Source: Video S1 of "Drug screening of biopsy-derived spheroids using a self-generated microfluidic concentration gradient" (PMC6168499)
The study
The authors build a PDMS microfluidic device for testing anticancer drugs on small 3D cultures of tumour cells, validate it with cell lines, and then use it with cells from human prostate biopsies.

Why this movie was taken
It is part of the basic description of the device and shows the culture period after seeding, with no drug step described. The cells are human high-grade glioma cells (UVW line; the supplement writes "UW", which we take to be UVW). A single-cell suspension was pipetted into the central channel and cells sedimented into square micro-wells, each 150 × 150 µm and 180 µm deep. Inner surfaces were treated with a surfactant (Synperonic F108) to make them non-adherent. The view is one greyscale transmitted-light panel (apparently brightfield), with no fluorescent marker, showing part of a 240-well array (about 7 rows by 7 full columns). Recorded at 12 frames per hour (5 min apart) for 24 h; the clock is printed at top right. Scale bar 150 µm.

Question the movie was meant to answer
What do the seeded cells do within the micro-wells over the first 24 h, and how does this compare between wells?

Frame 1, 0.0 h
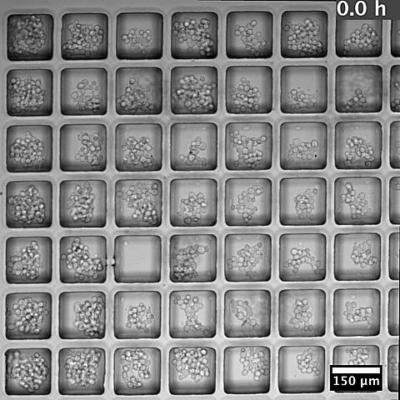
UVW glioma cells, which would normally spread and crawl on a surface, have settled as single cells into wells whose F108 coating forms a hydrated polymer brush that blocks protein adsorption and so denies integrins a foothold. With little to grip but one another, such cells usually aggregate: chance contacts are stabilised by cell–cell adhesion, often cadherin-based, and actomyosin tension then draws the loose group into a compact spheroid. In other spheroid systems, integrins bridged by secreted matrix also help. None of these molecules is labelled here, so the movie can test only the outcome: whether the cells in each well merge into one body, how fast, and whether cell number matters.

At 0 h the cells are still separate units. Nearly every one is round, with its own refractile outline and no spread edge or protrusion, as expected for suspended cells lacking substrate adhesion. They lie in loose, irregular heaps and chains with gaps between them, so position probably reflects sedimentation; touching neighbours need not yet be bonded. Seeding is uneven: wells toward the left hold crowded, overlapping layers, many toward the right roughly ten to thirty cells, and one well is empty. Each well is therefore a separate aggregation trial with a different starting number.

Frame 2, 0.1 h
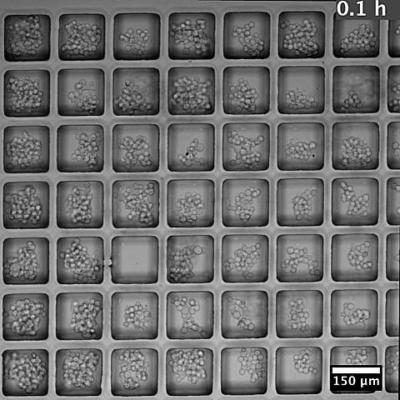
The cells are still loosely held in these first five minutes: they shift against one another, but no well has begun to compact into a single body. In one right-hand well of the third row, an open arch of cells has become a fuller heap, and two rows below it a clump has rearranged into a crescent. Other wells, including one with an arch around a bare gap, keep almost the same layout.

Shifts of about a cell diameter in five minutes would be fast for crawling, and the cells remain round without visible protrusions. Late settling, rolling or residual fluid motion after seeding is therefore the likelier cause, with the low-grip coating letting cells slide. Early adhesive bonds can form within minutes in other cells, so some touching neighbours may already be tethered, but the distinct outlines and persisting gaps give no sign yet of collective contraction in either crowded or sparse wells.

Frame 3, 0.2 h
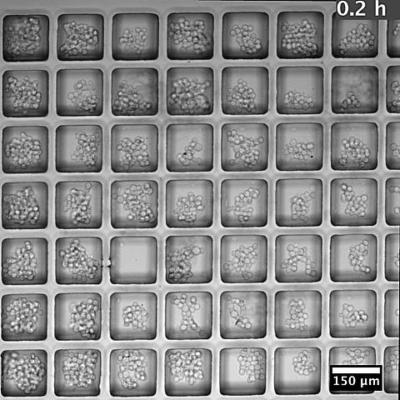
The cells are settling down but have not begun to pull together. Most wells shift less than in the first five minutes and keep their own layout: the arch around a bare gap in the fifth row persists, and the crowded left-hand heaps cover about the same area as before. Several sparse groups, including that arch, still slide or stretch by part of a cell diameter. Individual cells remain round and separately outlined.

In the rightmost full well of the fifth row, the group now trails a curved tail of cells, so it has become more drawn out rather than more compact. Such scattered, undirected shifts fit residual settling or rolling better than actomyosin-driven contraction.

The persistence of open arches and chains may mean that some neighbours are already weakly bonded, but cells simply resting on the well floor would look the same. So far, cell number makes no visible difference to compaction.

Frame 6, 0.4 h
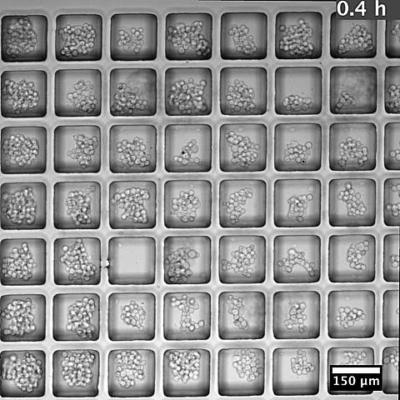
The glioma cells are starting to behave as linked groups: over about 15 minutes, local gaps close while the cells keep their round, separate outlines. In the fifth well of the fourth row, upper and lower clusters have joined into one crescent, and in the last full well of that row two clumps now form a continuous band. The loose, branched group in the fifth well of the third row has also filled in. The tail noted in the fifth row's last full well has shortened, although that group remains an open hook.

Contacts made by chance are probably being retained and widened by adhesion, perhaps with early cortical tension pulling neighbours closer. Passive sliding followed by sticking could produce the same gap closure. The fifth-row arch persists as a cleaner chain, which favours tethering but does not prove it.

This tightening is local: no group has rounded into a spheroid. Crowded wells shift less obviously, perhaps because their overlapping cells had fewer gaps to close.

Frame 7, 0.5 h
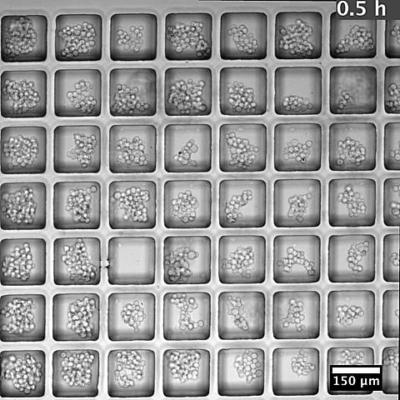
The glioma groups keep tightening in places, but unevenly, and still as clusters of separate round cells. In the fifth well of the fourth row, the crescent has drawn into a narrower, denser band, and in the third well of that row the gaps between its arms have partly filled. The fifth well of the second row also looks more tightly packed.

Other groups loosen or only rearrange: in the third well of the third row the lower-right cells have moved in, yet a gap now shows across the middle. A single cell at the upper-right edge of the fourth row's second group now stands out clearly. It was already there as a blurred ring, so it is probably a cell sinking onto the floor beside the group rather than a new arrival.

This mixture suggests weak, reversible contacts that let cells slide and re-pack, rather than sustained contraction of whole groups. The fifth-row arch still holds, and crowded wells keep much the same footprint, so cell number shows no clear effect yet.

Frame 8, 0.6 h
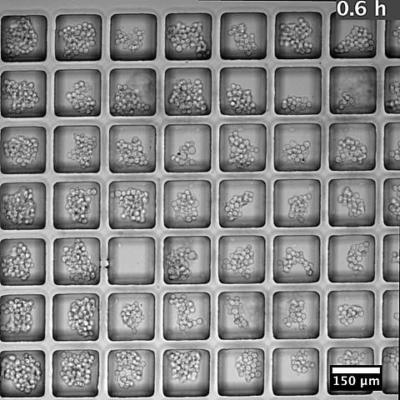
The glioma cells are still re-packing within loosely linked groups, with no well yet contracting as a whole. In the fifth well of the sixth row, the tapered lower end of the chain has gathered into a blunter clump while the narrow link to the upper cells holds. The fifth-row arch keeps its cells in sequence but bends slightly more sharply. A chain that changes shape without breaking favours real, if weak, tethers over cells merely resting side by side, with contacts acting as hinges around which cells roll.

Re-packing also goes the other way: the fifth well of the fifth row now has a more irregular edge, and the sparse third well of the top row remains an open arc. Cells stay round with separate outlines, so contacts have probably not yet broadened much under cortical tension. Crowded left-hand wells keep almost the same footprint, perhaps because neighbours block rolling, but five minutes is too short to establish a density effect.

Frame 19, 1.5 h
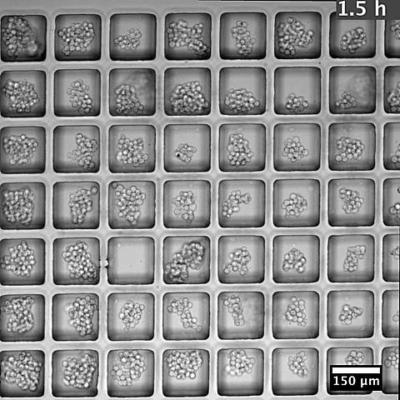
The glioma cells now show clear aggregation: contacts hold while whole chains fold into compact groups. The fifth-row arch stays open until about 1.0 h, then curls and closes by 1.3 h into one rounded cluster without shedding its end cells. That supports the earlier hinge idea: tethered cells roll around one another, gain contacts and are trapped by adhesion, probably helped by cortical tension. The sixth groups of the third and fourth rows have also gathered inward. The top row's sparse arc closes into a clump by 0.9 h but is drawn out into a band again by 1.5 h.

Timing varies between wells. The sixth row's fourth and fifth groups remain elongated, so low cell number alone does not ensure early rounding. Most crowded wells keep their footprint, although the second row's fourth heap has a smoother, rounder edge.

Cells are also still changing level. In the fifth row's fourth well, a thick diagonal mass appears within one five-minute step at 0.8 h, too abruptly for growth; a stacked heap probably toppled or a late clump settled. In the top row's first well, a blurred mass gathers beside the heap from about 1.2 h, probably cells lying above the focal plane. Cells elsewhere remain individually outlined, so these are cohesive aggregates rather than mature spheroids.

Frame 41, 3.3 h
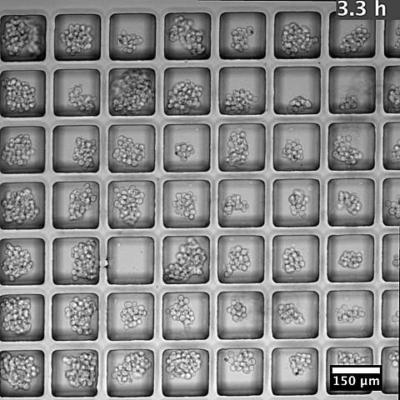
The glioma cells continue folding their chains into compact groups, and crowded heaps begin to draw in as well. The sixth row's fifth chain doubles back into a small round cluster, mostly by 2.7 h, and the fifth row's hooked last full group closes by about 2.3 h. Folding without visible shedding again fits adhesive contacts acting as hinges, and its slow, uneven pace suggests rounding depends partly on starting shape. In the fifth row's second well, a crowded heap pulls off the left of its floor by 3.3 h, and crowded heaps overall cover roughly a tenth less area than at 0.6 h.

Cohesion is not yet locking shapes in. The sixth row's sixth and seventh groups become more elongated, and the second row's second group opens into a curve. Contacts are therefore probably still weak, letting cells re-pack, and most keep separate outlines.

In the second row's third well, a dense mass fills the floor within one five-minute step at about 2.5 h, where a blurred shadow had hung beside the original heap. Cells held higher in the well or channel probably fell in, which makes late settling a stronger explanation for the fifth row's earlier mass. Starting number is therefore not fixed at 0 h.

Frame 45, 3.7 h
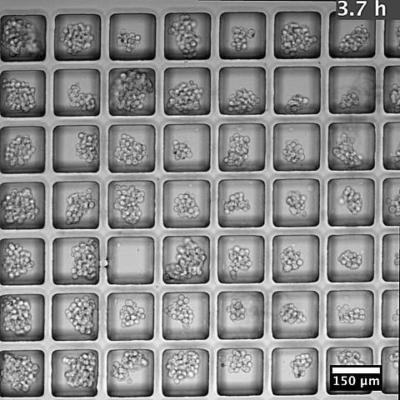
The glioma groups keep re-packing through weak contacts, some rounding up while one nearly pulls apart. In the fourth row's fourth well, the trailing cells tuck in over about 15–20 minutes and the group stays rounder. That row's seventh group straightens from a bent, two-lobed shape into a slanted, elongated body, still with a bright round object beside it, probably a cell above the focal plane.

In the bottom row's third well, by contrast, the once-continuous group opens a gap by about 3.5 h and remains as two lobes joined at most by a narrow bridge. Adhesion probably holds each lobe together better than it holds the link between them, so local pulling or rolling can strain that link.

The late-settled mass in the second row's third well withdraws from part of the floor. Its lower cells become a more distinct clump while the upper part stays blurred, probably stacked above the focal plane. Recently arrived cells therefore seem to be gathering, although slumping could contribute. Separate cell outlines persist, so compaction remains incomplete.

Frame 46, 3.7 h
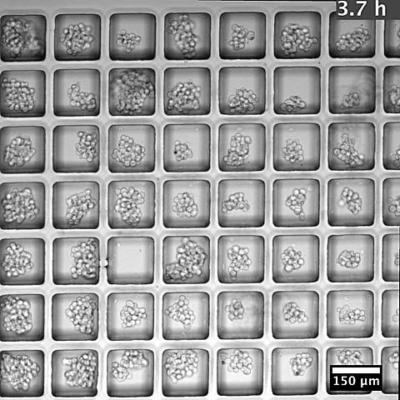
The glioma groups are still at the weak-contact stage: over roughly five minutes they flex and re-pack without a net step toward spheroids. In the fourth row's sixth well, a fairly compact group draws out downward into a tapered tail that stays attached. Its contacts therefore hold while cells slide or roll past one another, and early rounding remains reversible. The second row's sixth group flattens low in its well, probably by slumping or rolling.

Other groups tighten slightly. The bottom row's third group keeps its two lobes, but the lower one gathers into a denser clump, which fits stronger cohesion within lobes than between them. The fifth row's seventh group keeps its smooth, rounded outline, so some small aggregates hold their shape better than others.

The second row's late-settled mass again covers most of its floor, so its apparent withdrawal in my last note was not sustained gathering and may have been slumping or a focus difference.

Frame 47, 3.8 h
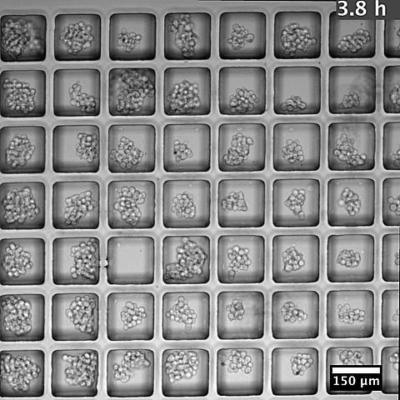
The glioma cells are still rearranging through contacts that hold, and one small group now shows a hint of tension along its edge. In the fourth row's fifth well, the uneven group with trailing right-hand cells draws into a tighter block with a nearly straight right side and a pointed lower corner. Loose round cells would leave a scalloped edge, so its boundary cells are probably flattened or stretched between neighbours, perhaps by cortical actomyosin. Chance packing or a tilt of the group could look similar, and five minutes cannot show whether the shape lasts.

Weak cohesion is still evident elsewhere. The sixth row's sixth group opens a notch between two lobes that stay joined, while in the bottom row's third well the two lobes meet more broadly again, so that link has not failed. The tapered tail in the fourth row's sixth well remains attached. Crowded wells change little, and most cells stay individually outlined.

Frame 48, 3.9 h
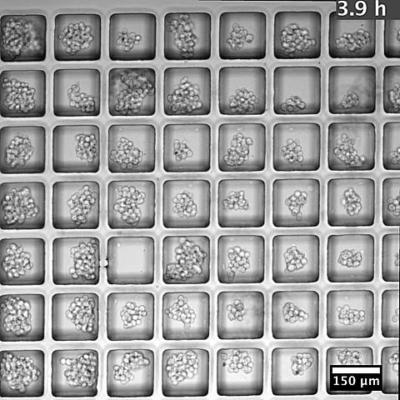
The glioma groups are still flexing on reversible contacts, and the tension hinted at in my last note did not last. In the fourth row's fifth well, the tight block with a straight right side has relaxed into a scalloped cluster of round cells with a few trailing to the right. Chance packing or a brief tilt now explains that edge better than sustained cortical tension.

Other groups shift without a shared direction. The fourth row's second group swings from a broad diagonal to a narrower, more upright shape, while the sixth row's third group becomes more indented on its right side. In the fourth row's sixth well, the tail shortens but its end cell stays attached, so the contact survives while neighbours re-pack around it.

Most crowded wells keep their footprint, and cell outlines remain distinct. Adhesion is probably holding groups together without yet overcoming their freedom to rearrange.

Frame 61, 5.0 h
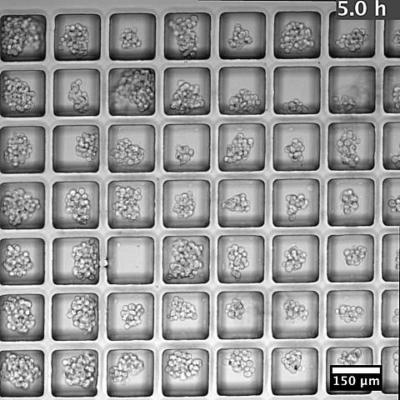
The glioma groups hold together over this hour, but most of what they do is still rearrangement. In the bottom row's third well, the two lobes touch across a broader waist by about 4.5 h, yet both stay recognisable, so the weak link has gained some contact without merging them. The second row's late-settled mass shifts its sharp lower clump to the right of the floor within one five-minute step at about 4.2 h, leaving a blurred part over the lower left. That is too sudden for contraction and suggests that stacked cells rolled or tilted.

In the fourth row's fifth well, the cluster tapers into a smoother-edged wedge by about 4.7 h and keeps roughly that form to 5.0 h. This revives the idea of flattened, tensed boundary cells, possibly through cortical actomyosin, although a tilted group could look similar.

The fifth row's seventh group has lost its smooth outline and become lobed, so my suggestion that it held its shape better was premature. The second row's sixth group slips slightly closer to its lower wall while its left-hand neighbour stays put, so this is local sliding on the non-adherent coating. Most cells remain individually outlined.

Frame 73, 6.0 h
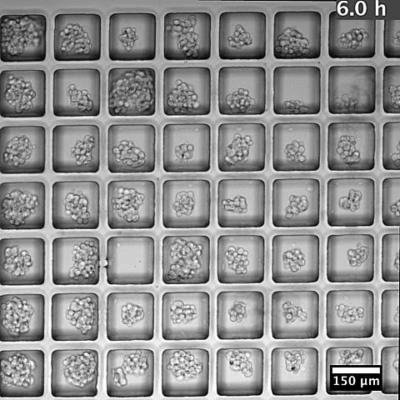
The glioma groups that hold together are gaining contacts and smoothing their edges, while weak links still give way. In the fifth row's fifth well, the cell trailing below the group tucks in by about 5.7 h and the cluster stays a compact oval. The sixth row's third group also rounds up, and the bottom row's second heap develops a rounder, more continuous edge, so a crowded group can consolidate too. Adhesive contacts are probably widening, perhaps with cortical tension pulling in outlying cells.

In the bottom row's third well, the notch between the two lobes deepens from about 5.3 h, and by 6.0 h a clear gap separates most of their length. The broader contact there was therefore not secure. The second row's late-settled mass re-covers nearly its whole floor from about 5.8 h, probably by slumping or toppling, so it is not yet gathering steadily. The fourth row's fifth wedge becomes a block with a narrow arm, so its boundary remains changeable.

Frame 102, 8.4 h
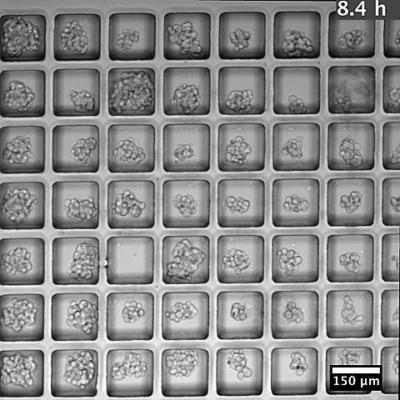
The glioma heaps in crowded wells, which have been shrinking for several hours, now gain rounded edges. The top row's first heap draws back from its right wall to a rounded margin and takes in the blurred cells that lay beside it, and the fourth gathers from a ragged two-part heap into one mass. In the fifth row's fourth well, the boundary becomes smoother and more continuous, most clearly by 8.4 h. Widening adhesive contacts, probably with cortical tension along the outer cells, would explain this, though slumping may contribute.

Small groups also shorten: the fourth row's fifth loses its arm by about 6.8 h and stays compact, while the second row's second chain folds into a clump. The bottom row's third group closes its gap again, so the separation in my last note was reversible. The fifth row's sixth cluster stays rounded until about 7.2 h, then becomes knobbly, and the sixth row's seventh turns upright but remains elongated. Cohesion still permits re-packing, and no group is a smooth spheroid.

Material above the wells is moving too. The shadow over the second row's seventh well deepens at about 7.9 h, and near 7.3 h a blur over the sixth row's fifth well thins as the sixth well dims. Unsettled cells are probably shifting along the channel or across the walls between wells.

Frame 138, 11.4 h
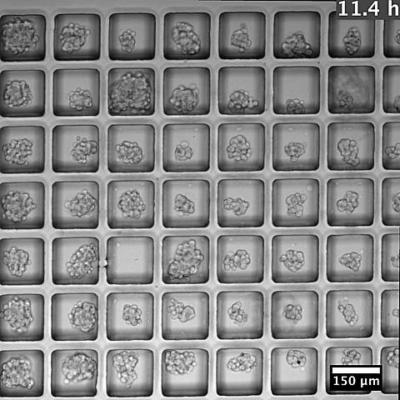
The glioma groups are becoming more cohesive, and several crowded ones now round up as single bodies. In the fourth row's third well, the splayed arms persist until about 10.4 h, then fold in within an hour to make a nearly circular cluster. The sixth row's second heap draws in its tail more gradually and gains a smooth, continuous margin by 10.9 h. This slow rounding, with cells retained, fits widening adhesive contacts and probably cortical tension at the surface better than one-off slumping. The top row's fourth heap also smooths into an oval, its boundary cells less separately outlined.

Small groups follow: the bottom row's fifth cluster draws in its trailing large round cells and becomes a compact, elongated oval by about 10.4 h, and the fifth row's sixth re-rounds, so its knobbliness was temporary.

Cohesion still permits reversals. The sixth row's fourth group, rounded at 9.9 h, opens into a smooth lobe trailing looser cells, and the bottom row's third elongates. Tight and loose contacts probably coexist within one aggregate.

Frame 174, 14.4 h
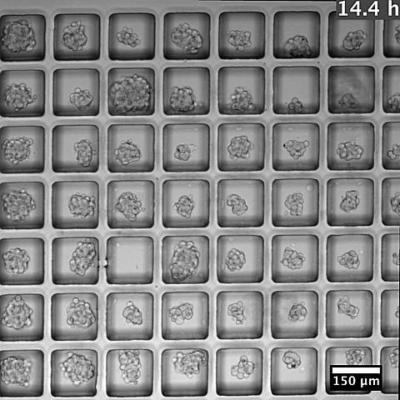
The glioma aggregates are compacting further, with more boundaries becoming smooth as neighbouring cells lose their separate round outlines. In the fifth row's fifth well, the trailing left-hand cells are drawn in over about an hour, and the last knob is absorbed by about 14.2 h. The crowded fourth group of that row also changes slowly: its ragged lower-left end is gradually absorbed into a smoother oval. The sixth row's third group becomes a smooth-edged teardrop. Widening contacts and cortical tension probably flatten boundary cells against one another, and large groups may simply need more cell rearrangements to round up.

Smoother edges do not always mean rounder groups. The bottom row's sixth cluster stays a smooth oval until nearly 14 h, then by 14.4 h arches over a bright round cell and a dark particle at its lower edge. The third row's sixth becomes triangular with a projecting cell. The bottom row's fifth oval also loosens into a lobed cluster, so its earlier rounding was temporary. Strong cohesion therefore seems compatible with continuing active re-packing, although tilting could contribute to some of these shape changes.

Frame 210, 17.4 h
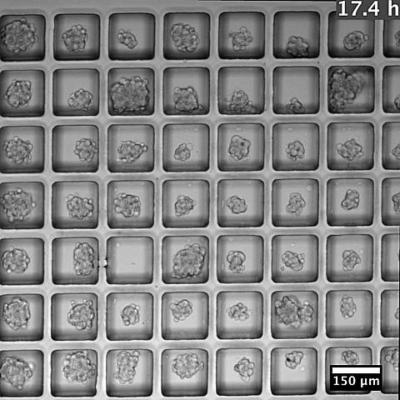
Large, already cohesive aggregates are dropping into wells, so starting number is still changing late in the culture. In the second row's seventh well, the shadow that has hung above the small group becomes a large clump within one five-minute step at 15.2 h. In the sixth row's sixth well, a big lobed mass arrives just as suddenly at 16.0 h, while the right side of the neighbouring fifth well clears, as if the mass had overhung both. Both arrivals are far too abrupt for division; the cells probably bound together above the wells for hours before falling. The sixth-row mass keeps a smaller right-hand lobe, perhaps the original group, so contact has not produced full fusion within about an hour and a half.

Elsewhere, cohesion continues to round groups. The bottom row's fourth heap gathers its ragged edge into an oval by about 15.4 h, and the third row's triangular sixth group becomes compact. In contrast, the fifth row's fifth cluster, compact in my last note, extrudes a lower lobe from about 15.6 h and becomes mushroom-shaped, showing that small groups still re-pack despite strengthening contacts.

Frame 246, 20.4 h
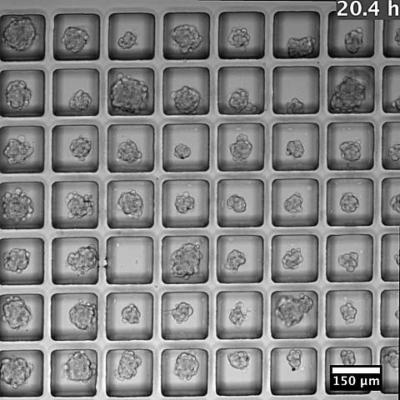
The late-arriving masses are now joining into single bodies, so whole aggregates can coalesce over hours. In the sixth row's sixth well, the right-hand lobe swings upward and its cleft fills until, by 19.9–20.4 h, one wedge-shaped mass remains. The second row's seventh mass comes off the left wall within about ten minutes near 18.7 h, probably by rolling, and settles as a broad dome with a lobe at its lower left; a blurred shadow still lies over its upper right. The third well's mass pulls back from its upper corners. Adhesion probably widens the shared boundaries while cortical tension rounds the surface, though settling may help.

Crowded groups gain smooth margins too: the top row's first heap and the bottom row's fourth become nearly circular, with fewer separate cell outlines. The fifth row's fifth cluster draws in its lower lobe by about 19.1 h but pushes out a lobe again by 20.4 h, and that row's second becomes broader and lobed.

At 20.4 h, fine threads reach from the sixth row's fourth and fifth groups. The fourth group's thread spans to the wall in that frame alone. They could be cell processes, but fibres or debris are likelier in the fifth, where a dark rod lay among the cells at 0 h.

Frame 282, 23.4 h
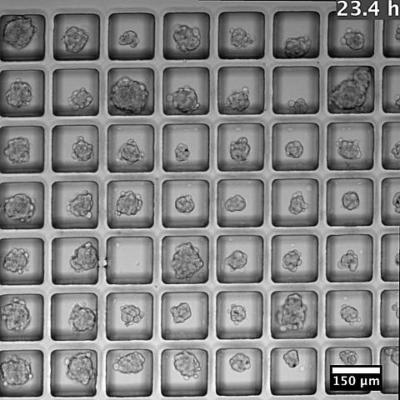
The glioma aggregates approach the end of the day as cohesive bodies, and the tightest now look like young spheroids. In the fourth row, the fourth, fifth and seventh groups have smooth outlines with few distinct cells inside, and the second row's large third mass becomes rounder. Widened contacts and cortical tension probably explain this in both small and large groups. Bright round cells still stud many margins; they may be loosely attached, dividing or dying.

Shapes still change, but more slowly: from one frame to the next the cells now keep their arrangement far better than they did in the first hours, as expected if contacts have strengthened. The sixth row's sixth mass turns from a wedge into an upright, knobbly body, but stays joined. The second row's seventh gains an upper-right lobe at about 21.6 h, where a blurred shadow had lain; stacked cells probably slid down, making this another late addition.

The fine threads vanish within about an hour, leaving cell processes and drifting fibres both possible. The empty well stays empty, and wells that started with wider groups hold the larger aggregates, so cell supply, including late arrivals, largely sets aggregate size.

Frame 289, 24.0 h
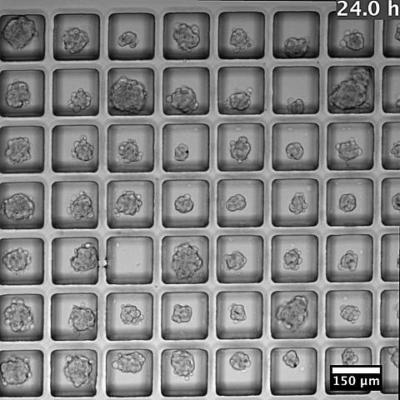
The glioma aggregates finish the day as cohesive young spheroids that are stiffening in arrangement but not yet fixed. In the sixth row's sixth well, the large late-arrived mass leans and draws in its lower knobs over about 20 minutes, becoming a slanted oval by 23.8 h with no visible break. Its cells probably now share enough adhesion to move as one body, with cortical tension smoothing the margin, although a roll or tilt could also hide those knobs. The second row's third mass is nearly circular, and the top row's first keeps a smooth, compact outline.

Small groups change only slightly: the sixth row's fourth and fifth become squarer, and the fifth row's fifth keeps the corner on its left side, with a sharper notch. The second row's seventh mass keeps its upper-right lobe, so its parts have not fully rounded together.

Across the array, wells with few and many cells both formed essentially single aggregates within 24 h. Supply mainly set their size, while compaction and smoothness still vary between wells.

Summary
UVW glioma cells denied a grip on the F108-coated floor end up adhering to one another. At 0 h they lie as round, separately outlined cells in uneven heaps and chains. Until about 0.2 h they mainly settle and roll; from 0.4 h local gaps close, and by 1.3 h the fifth-row arch folds into a cluster without losing its end cells. Contacts hold but remain pliable: groups lengthen, split into lobes and rejoin through 3.8–8.4 h. Crowded heaps draw in from about 2–3 h, and from about 8 h more of them gain rounded, continuous edges as boundary cells lose their separate outlines. Rearrangement slows throughout, so cells keep their places from frame to frame much better at 24 h than in the first hours. By 24 h most wells hold a cohesive young spheroid.

Adhesion probably makes contacts persist and widen while cortical actomyosin tension rounds the surface. In mammary cell lines, E-cadherin stabilises existing contacts rather than making new ones, and an intact actin cytoskeleton is needed for aggregation (PMC6361217). Cadherins, integrins, matrix and myosin are unlabelled here, so their roles in UVW cells are inferred. Sudden arrivals at about 2.5, 15.2 and 16.0 h, each within five minutes, added cells to three wells; shadows above the wells preceded them, and the masses then partly rounded up over hours.

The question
Over 24 h the seeded cells gather, link and compact into essentially one aggregate per occupied well; the empty well stays empty. The 0.0, 0.6, 3.8, 11.4 and 24.0 h frames show the sequence. Wells share this outcome but differ in path: small groups often fold into clusters within hours, while crowded heaps shrink steadily, covering roughly a tenth less floor by 3.3 h, a sixth less by 6 h and a quarter to a third less by 24 h. Starting shape and late arrivals also matter. Among 34 wells without an obvious late arrival, those with the larger starting footprint ended with the larger aggregate (rank correlation about 0.9). At 24 h some bodies are still lobed, elongated or knobbly.

The movie answers clearly that aggregates form, but only partly how wells compare, because footprint is not cell number and stacked or tilted groups hide depth. It does not show viability or mechanism.

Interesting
1. Small groups round up and loosen repeatedly, but this re-packing fades over the day. Aggregates may start fluid, with cells exchanging neighbours, and become more solid as contacts strengthen. Tilting or rolling can mimic re-packing, and smoother aggregates offer fewer features to follow. Moderately confident. Test: track labelled nuclei in 3D, with and without myosin inhibition.

2. Late masses end in different shapes: the second row's third, in place since 2.5 h, becomes nearly circular, while its seventh keeps a lobe at 24 h. That lobe came into view only at about 21.6 h from a shadow above, so it may be a second arrival with little time to fuse rather than a slowly rounding part. In other aggregates, surface tension and viscosity, which govern fusion, depend on contractility (PMC3563668). Confident about the arrivals, less about the cause. Test: bring together two differently labelled aggregates of known age and size, then measure mixing and neck width.

3. Bright round cells persist on many margins at 24 h. They could be weakly adhesive, dividing or dying cells, or late settlers. Confident they are there, unsure what they are. Test: live imaging with a viability dye and a histone reporter, then adhesion-protein staining.

